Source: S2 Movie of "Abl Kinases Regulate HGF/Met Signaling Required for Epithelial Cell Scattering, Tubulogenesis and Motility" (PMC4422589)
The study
The authors use cultured epithelial and cancer cells to test what the Abl family kinases (Abl and Arg) do in the response to hepatocyte growth factor (HGF), which acts through the receptor Met. They block the kinases with drugs or knockdown and look at cell shape, movement, actin and the GTPase RhoA.

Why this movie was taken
It is the drug-treated half of a pair; S1 Movie is HGF without the drug. MDCK (dog kidney epithelial) cells carrying a RhoA FRET reporter were plated sparsely, serum-starved overnight and given 50 ng/ml HGF for 3 hours with 10 µM STI571, an Abl kinase inhibitor. Single panel, live microscopy. Pseudo-colour shows the FRET/CFP ratio, a readout of RhoA activity, after shading and background correction; cell-free areas are masked black. No colour key is given; warmer colours presumably mean a higher ratio. The methods give one image every 45 s, and 241 frames would fit about 3 hours. No clock or scale bar is visible; whether pre-HGF frames are included is not stated.

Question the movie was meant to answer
With the inhibitor present, does RhoA activity change over time after HGF, and if so where in the cells, and do the cells change shape or move?

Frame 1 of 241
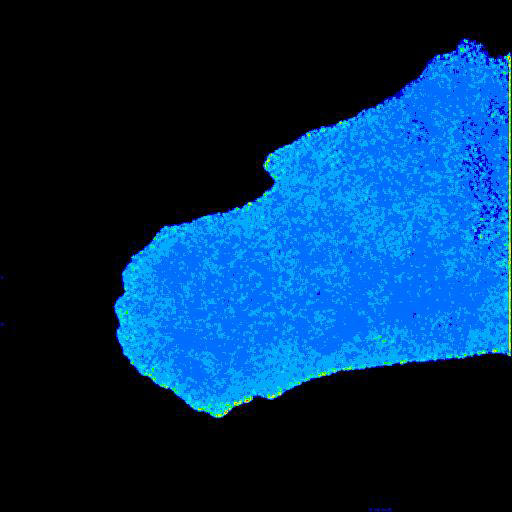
These MDCK cells are kidney epithelial cells that normally hold together as islands through cadherin junctions tied to a contractile actin belt. HGF binds the receptor Met and, as known from other work, makes such islands spread, loosen and scatter. RhoA is a switch in that process: when GTP-bound, it drives ROCK and myosin II contraction and formin-based actin assembly, so its level and location help decide whether an edge extends or pulls in. In other cells, the Abl-family kinase Arg restrains RhoA by activating p190RhoGAP [PMC6523970]; the experiment asks how RhoA and cell shape behave under HGF when STI571 blocks Abl, although the drug also hits a few other kinases.

At the start, RhoA activity is low and nearly even across most of the cell mass, with a slightly higher FRET/CFP ratio near the free margin. The exception is a strip deep in the mass, far from the blunt lobe, where the ratio is lower but much noisier; its cells probably carry little reporter, so weak signal there adds noise without raising the average. The highest ratios are small spots along one side of the blunt lobe, perhaps local contractile edge activity, though thin edges also give noisy ratios. The cells are spread, with a smooth concave flank suggesting an edge under tension and a gently scalloped front. No internal borders are resolved, so I can't tell how many cells are present, or whether HGF has already acted.

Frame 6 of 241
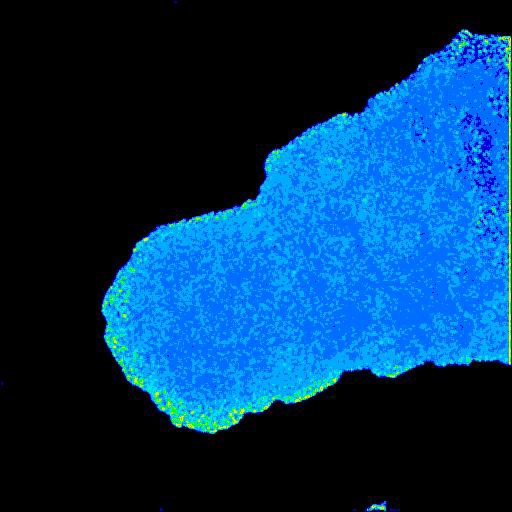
The cells are extending their free edge, probably by Rac- and Arp2/3-driven actin assembly, and RhoA activity appears to rise in the same rim. Over about four minutes (at 45 s per frame), the blunt lobe advances steadily and its narrow high-ratio margin widens into a speckled band, strongest at the lower corner and then along the front. The interior stays low, so the change is local rather than cell-wide.

The once-smooth flank puts out several small, rounded protrusions, and the opposite margin also moves outward and partly fills its notch, so the cells are spreading on several sides, not gliding one way. This weakens my earlier contractile reading of the bright spots, since those edges are advancing. In other cells RhoA is active at protruding edges, where it can support formin-built actin and ruffling. However, a newly thinned lamella has weak signal, which could inflate the ratio. An early HGF response is plausible, but the time of HGF addition is unknown.

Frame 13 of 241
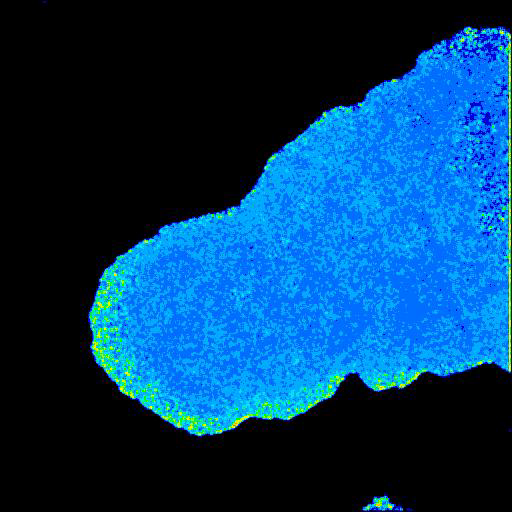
The cells keep spreading, and the zone of apparent RhoA activity grows with the new lamella. Over about five minutes, the blunt front advances, mostly in the first half, then nearly stalls. Its high-ratio band widens outward while the inner boundary hardly moves, so the raised signal occupies mainly newly extended cytoplasm. The lower corner barely advances yet keeps its band, so a high ratio doesn't by itself mean an edge is moving; RhoA there may be supporting actin bundling or ruffling, though thin-edge noise would give the same pattern.

The opposite flank shows the converse: its rounded protrusions merge and fill the step beside the lobe, with only a thin raised rim. Protrusion there evidently doesn't need a broad RhoA-rich zone. Along the lower margin, two bulges push out around a cleft that stays put, perhaps held by adhesions or marking a cell boundary. The interior ratio stays low, and nothing suggests whole-cell contraction or cells separating.

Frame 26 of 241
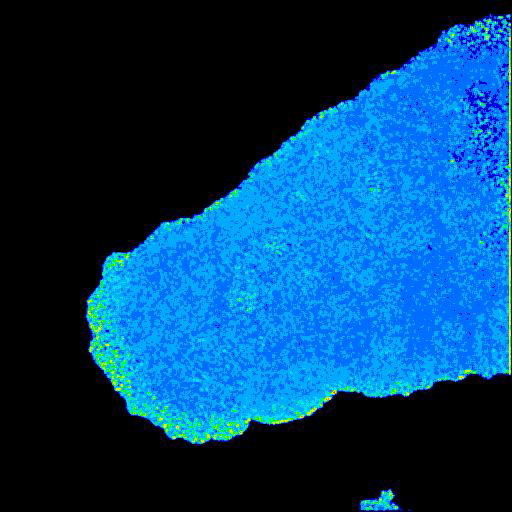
The cells now spread mainly by filling in concave stretches of their margin, while the blunt front hardly advances over these ten or so minutes. Protrusion closes most of the notch beside the lobe, leaving a straighter flank with only a thin, patchy rim of raised RhoA activity. The lower cleft also shallows as its neighbouring edge moves out, so I should revise my earlier idea that it was firmly held. The front keeps its high-ratio band but becomes scalloped, and a small protrusion with raised signal appears at its upper corner late in the interval, suggesting local ruffling. On the bulge between the lower clefts, the band narrows as outward growth slows.

Several faint, rounded patches of higher ratio appear in the interior and stay in place for minutes. Combining the frames of this interval brings out faint outlines of many joined cells, and each patch is only a fraction of one cell wide, so they lie inside individual cells, some perhaps over nuclei. They could be local RhoA activity or a ratio bias where the cell is thin or thick. The cell body shows no general rise in RhoA and no contraction.

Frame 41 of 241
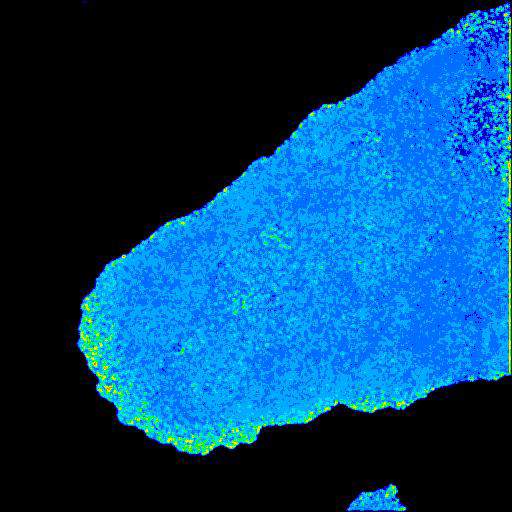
The cells keep spreading slowly, and the zone of apparent RhoA activity now travels with the leading edge. Over about eleven minutes the front and lower corner creep outward together, and the high-ratio band keeps roughly its width, so its inner boundary also moves out and the cytoplasm behind returns to the low interior ratio. I described that boundary as nearly fixed earlier; it no longer is. RhoA, or the ratio of the thin lamella, thus seems tied to distance from the edge, perhaps by continual activation there and inactivation behind.

The upper-corner protrusion loses its raised signal and blends into the flank without obvious retraction, as expected of a transient ruffle. Small scallops at the front come and go, and the flank and lower bulges also move out modestly with thinner rims. A separate cell nearby extends farther into view. With STI571 present, protrusion continues, without general RhoA activation, contraction or visible scattering.

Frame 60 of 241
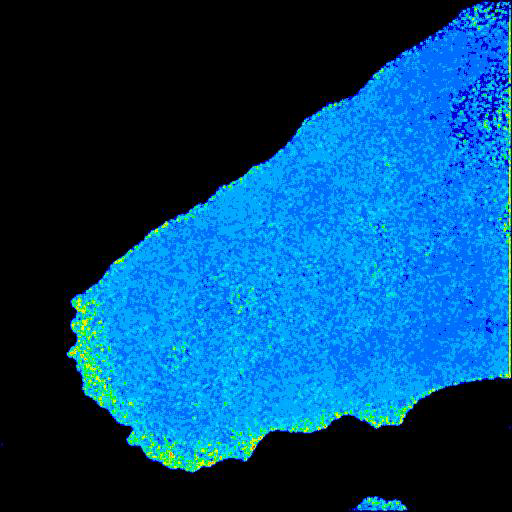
The leading edge is dividing into separate protruding sectors, rather than filling in its concavities as it did earlier. Over about fourteen minutes the front and lower corner creep outward at a slow, fairly steady pace. A cleft forms between them, where the zone of high RhoA activity narrows. On the lower margin, one bulge grows into a blunt, high-ratio projection, while the neighbouring flank stays put as a smooth, low-ratio arc. Such arcs often form where contractile actin bundles span adhesions, but neither is labelled here.

The front's high-ratio band keeps its width as it advances, supporting a zone tied to the edge. Its brightness and scallops fluctuate, consistent with ruffling or thin-edge noise. One interior patch fades while others persist, so these spots aren't all stable.

The upper flank shows little net advance. The separate cell loses its pointed protrusion and retreats, so STI571 has not abolished local retraction. The main mass shows neither general RhoA activation nor scattering.

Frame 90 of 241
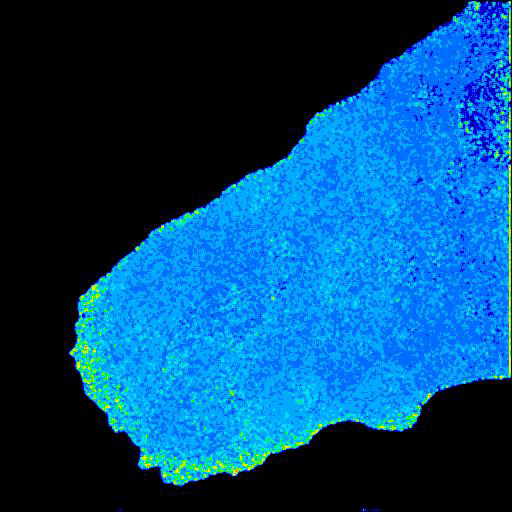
The leading edge goes back to filling concavities while the blunt front stalls and the upper flank starts to draw in. Over about 22 minutes the front's tip hardly moves and its upper corner pulls back slightly, yet the high-ratio RhoA zone persists there. The zone therefore doesn't simply report outward speed; actin may be assembling there while retrograde flow or failed adhesion cancels the advance, or thin-edge noise may contribute.

Growth shifts to the lower margin. The lower corner creeps outward; the step behind it sharpens at first, then fills quickly in the middle of the interval, and the raised ratio extends along the new sloping edge. The cleft beside the front also fills, though a shallow notch returns, so I overstated a lasting division into sectors. The blunt lower projection widens sideways into the smooth arc with only a thin raised rim.

The upper flank retracts slightly, mostly in the second half, opening a shallow notch with no wider RhoA rim. The island's gains and losses now nearly cancel, so net spreading has almost stopped. The separate cell withdraws from view. Faint interior patches brighten and fade over minutes, with no general RhoA activation, contraction or scattering under STI571.

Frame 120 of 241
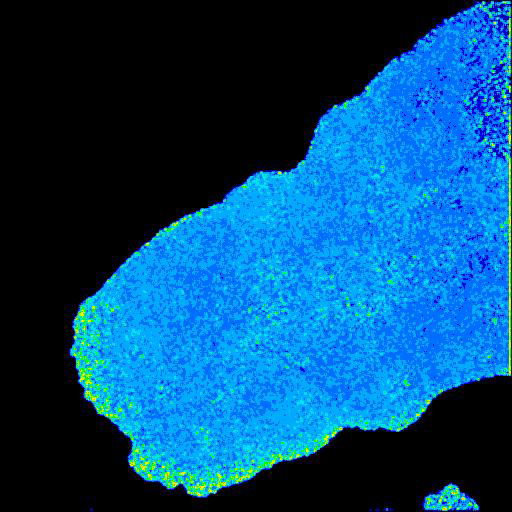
The cell mass now protrudes on one side while its opposite flank draws in. Over about 22 minutes, the lower corner and lower margin creep outward and the arc between them and the blunt projection fills further, so the projection merges into a sloping edge with a continuous rim of raised RhoA activity. The front's tip stays put, keeping its high-ratio band, so this isn't drift of the whole field.

On the upper flank, the shallow notch deepens steadily throughout the interval as its sides withdraw. This is the clearest local retraction in the main mass so far, yet its rim shows no broad rise in the ratio. Pre-existing myosin tension or weakened adhesion could pull it in without a detectable RhoA burst; low resolution at the edge could hide one.

A separate cell, perhaps the one that left, pushes a lobed, high-ratio protrusion into view. In the interior, faint patches strengthen behind the lobe late in the interval and last for minutes, so they aren't simple flicker, but there is no general RhoA activation or scattering under STI571.

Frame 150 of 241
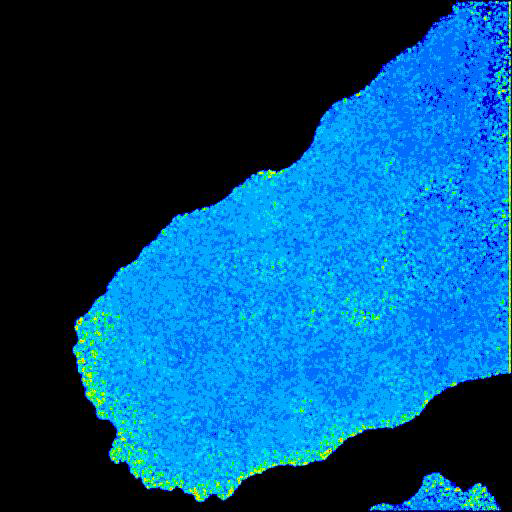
The leading edge is re-spreading at the lower corner while the rest of the margin largely holds. Over about 22 minutes the cytoplasm at the cleft beside the front pushes outward, mostly in the first half, so the cleft shifts outward and shallows. The high-ratio RhoA band moves out with the corner rather than staying put, again consistent with a zone maintained at the edge, though thin-edge noise would follow it too.

The front's tip still doesn't advance and its upper corner draws back slightly, yet both keep raised RhoA: neighbouring edges with similar ratios behave differently. The sloping lower margin fills another step, while the bulge beyond it pulls in slightly. The upper notch stops deepening and its steep side softens, so that retraction was local and self-limiting.

Deep in the island, patches around a few cells reach their strongest ratio so far; some brighten while others fade, over ten minutes or more. That is too slow for frame-to-frame noise and may be a weak, local RhoA rise, but most of the interior stays low. The separate cell extends two lobes into view, with lower-ratio cytoplasm behind its raised rim. Protrusion remains active under STI571, without scattering.

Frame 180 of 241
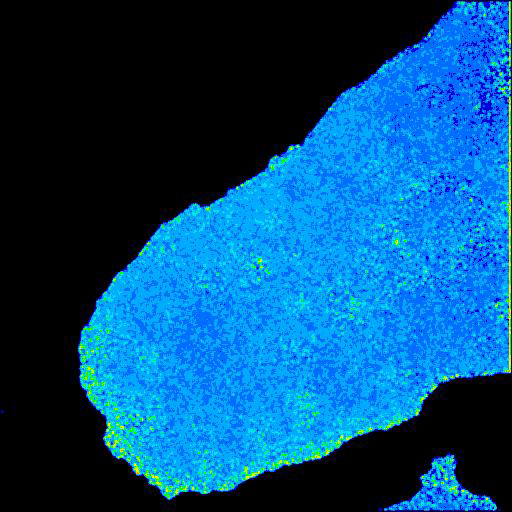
The cells reverse their earlier retraction on the upper flank: over about 22 minutes protrusion fills the notch, mostly in the first two-thirds, leaving a nearly straight edge. This supports my reading of that retraction as local and self-limiting. Raised RhoA activity is confined to a thin, patchy rim and small spots, including a little ruffle-like protrusion late on, so the filling needs no broad RhoA zone. Rac-driven actin assembly probably does most of the work.

At the blunt front the tip draws back slightly, and its upper corner rounds off late in the interval. The high-ratio band there starts to weaken and narrow, after holding steady for most of the recording, but remains visible. The lower corner pulls in its small lobes and sharpens into a point, keeping its band, as the cleft beside it shifts outward again.

The separate cell loses one lobe and extends the other into a narrow, high-ratio projection. The strong interior patches subside slowly while weaker ones appear elsewhere. STI571-treated cells thus still remodel their edges, without general RhoA activation, whole-cell contraction or visible scattering.

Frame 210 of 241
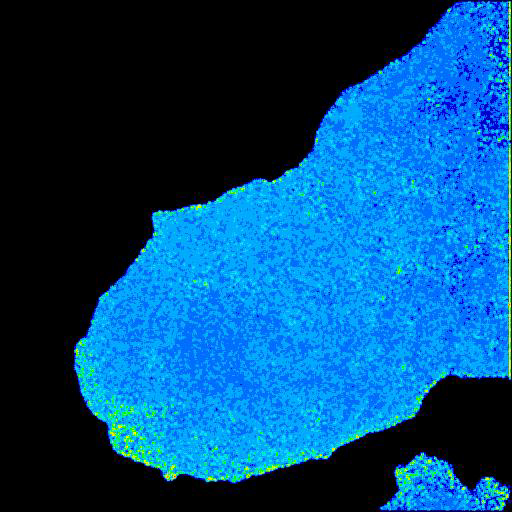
The upper flank switches back from protrusion to retraction. Over about 22 minutes the small ruffle there disappears, then the notch reopens, mainly in the middle of the interval. The flank thus seems to cycle between extension and withdrawal, so "self-limiting" missed that the retraction could recur. Its rim again stays thin and patchy, with no detectable broad RhoA rise.

Closer to the front, a sharp corner extends while the edge below it draws in slightly. A firm adhesion resisting tension could give this shape, but neither is labelled.

The lower corner loses its point, quickly at first and then slowly, and rounds inward. Its high-ratio zone nevertheless remains broad, while that of the nearly stationary front weakens and narrows. High RhoA activity here accompanies withdrawal, whereas earlier it accompanied advance, further separating the ratio from edge direction.

The separate cell broadens its projection and extends a second high-ratio lobe. Some interior patches fade; general RhoA activation and scattering remain absent under STI571.

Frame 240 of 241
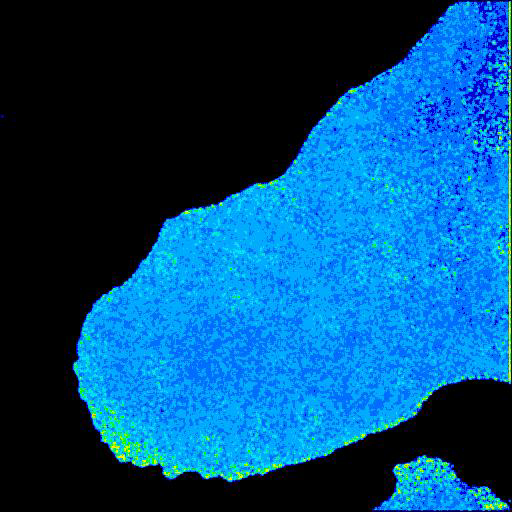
The cells end the recording by reshaping their margin locally rather than contracting or separating. Over about 22 minutes the sharp corner on the upper flank blunts, fastest in the first few minutes, and the edge below it draws into a smooth concave arc. If an adhesion held that corner, it evidently gave way, and tension probably shaped the arc. The upper notch partly refills in the last ten minutes. Before and during refilling, a streak of raised RhoA activity runs inward from the notch for many minutes; it develops once the retraction has largely stopped, so it more likely marks a strained cell border or a response to strain than the cause of the pull.

At the lower corner, a lobe pushes out beside the cleft in the first several minutes, then draws partly back, leaving a more continuous front. RhoA activity stays highest here through both movements, so the ratio again fails to predict edge direction. The blunt front's band has faded almost to its starting level. The separate cell's second lobe flattens.

With STI571, raised RhoA thus remains at one corner and thin rims over a low interior. In the untreated S1 movie the ratio instead rises across most of the cell mass, though it is a single field.

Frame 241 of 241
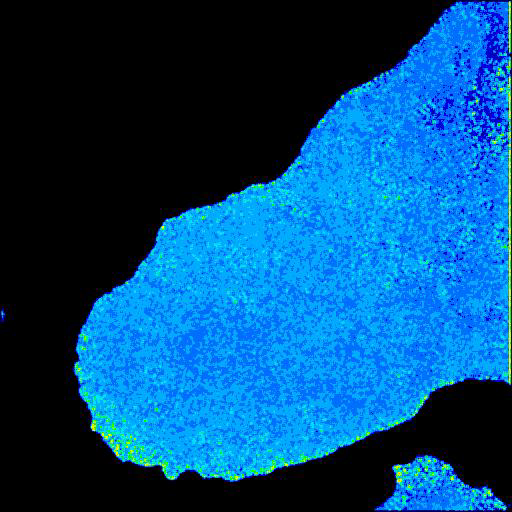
The cells keep their shape over this last 45 s step, so it mainly shows how much the RhoA signal varies between consecutive images. The raised FRET/CFP zone stays at the lower corner but dims there, one of the larger single-step falls of the recording, and its bright spots rearrange; a small high-ratio point appears at the corner's edge. That could be a tiny ruffle, though one frame can't separate it from edge noise. The blunt front keeps only scattered raised spots.

Two faint interior patches behind the lower margin dim slightly, and the separate cell's smaller lobe loses much of its high ratio. Changes this quick could be brief RhoA activity or measurement noise, so one dim frame says little. The interior patches deserve more weight than that, because followed over many frames they brighten and fade over ten minutes or more. The corner zone is better supported still because it persists while its spots change, although a steady thin-edge bias could also persist. No contraction or separation accompanies these fluctuations.

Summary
A sheet-like island of joined MDCK cells spreads by building actin at its free margin, while RhoA can drive contraction through ROCK and myosin or support formin-built actin at the edge. At the start, the FRET/CFP ratio is low and nearly even, apart from a low, noisy strip deep in the island. By about 4 minutes, the front advances and its RhoA rim widens; by about 9 minutes, a distinct high-ratio band lines the front and lower corner. The island's visible area grows by about 36% in the first 44 minutes, first by advance of the whole front and filling of the upper-flank notch, then at the lower margin. It grows only a few percent more afterwards.

From about 45 to 180 minutes, the cells mainly remodel locally. The upper flank starts to draw in after about 55 minutes, is deeply notched by 89, refills by 134, retracts again by 157 and partly refills by the end. The lower corner advances, draws in, then pushes out and partly back. Its RhoA band persists, while the front's holds until about 112 minutes and then fades nearly to its starting level. Most of the interior stays low, but small patches within cells brighten and fade over ten minutes or more, strongest around 75-115 minutes. No scattering or whole-mass contraction is visible. A neighbouring cell withdraws by 67 minutes; it or another later protrudes into view.

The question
Largely answered for this field. With STI571, apparent RhoA activity changes mainly at the edge: it rises at the front and lower corner between frames 1 and 13, persists at both through frame 150, and then declines at the front while remaining at the corner. The cell bodies show only a slight average rise, with weak, slowly changing patches. The cells clearly change shape, with early spreading (mostly frames 1-60) followed by local protrusion and retraction, but the main mass makes no clear directed migration.

The companion movies help. In HGF alone (S1), the ratio rises strongly across the cell bodies over the same frames; in the DMSO control (S3) it rises in a large interior region. With the other Abl inhibitor, GNF2 (S4), it does not rise. Edge bands occur in both controls, so the difference lies in the cell bodies: Abl inhibition probably blunts the broad RhoA response to HGF. This is opposite to what loss of p190RhoGAP activation alone would predict. S1 does not visibly scatter in this time either, so absence of scattering here is not evidence for a drug effect. Each movie is one field with a different starting ratio and no colour key, HGF addition is unmarked, and thin-edge bias remains possible.

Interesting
1. The cells protrude with different RhoA patterns. The front and lower corner carry a broad band, whereas the upper flank advances with only a thin rim. These could be RhoA/formin-rich and mainly Rac/Arp2/3-driven edges. Confidence is moderate for the pattern, low for the mechanism. Test with Rac and RhoA sensors, formin or Arp2/3 inhibitors, and a binding-dead sensor to exclude thickness bias.

2. High RhoA activity does not predict edge direction: the lower corner keeps its band while advancing, retracting and advancing again, and the front keeps its band for over an hour after it stalls. In fibroblasts, too, RhoA can stay active through protrusion, stalling and retraction [PMC4766498]. RhoA may maintain cortical actin whose effect depends on adhesion and retrograde flow. Confidence is moderate. Test by tracking edge velocity, actin flow and paxillin alongside the sensor.

3. The upper flank retracts twice without a broad RhoA rise at its rim, but after the second retraction a streak of raised ratio runs inward from the notch. Existing myosin tension or adhesion release could do the pulling, with RhoA responding later, perhaps along a strained cell border; a brief earlier pulse may be missed. Confidence is moderate for the order, low for the cause. Test with faster imaging, labelled myosin, junctions and adhesions, ROCK inhibition, and matched untreated cells.

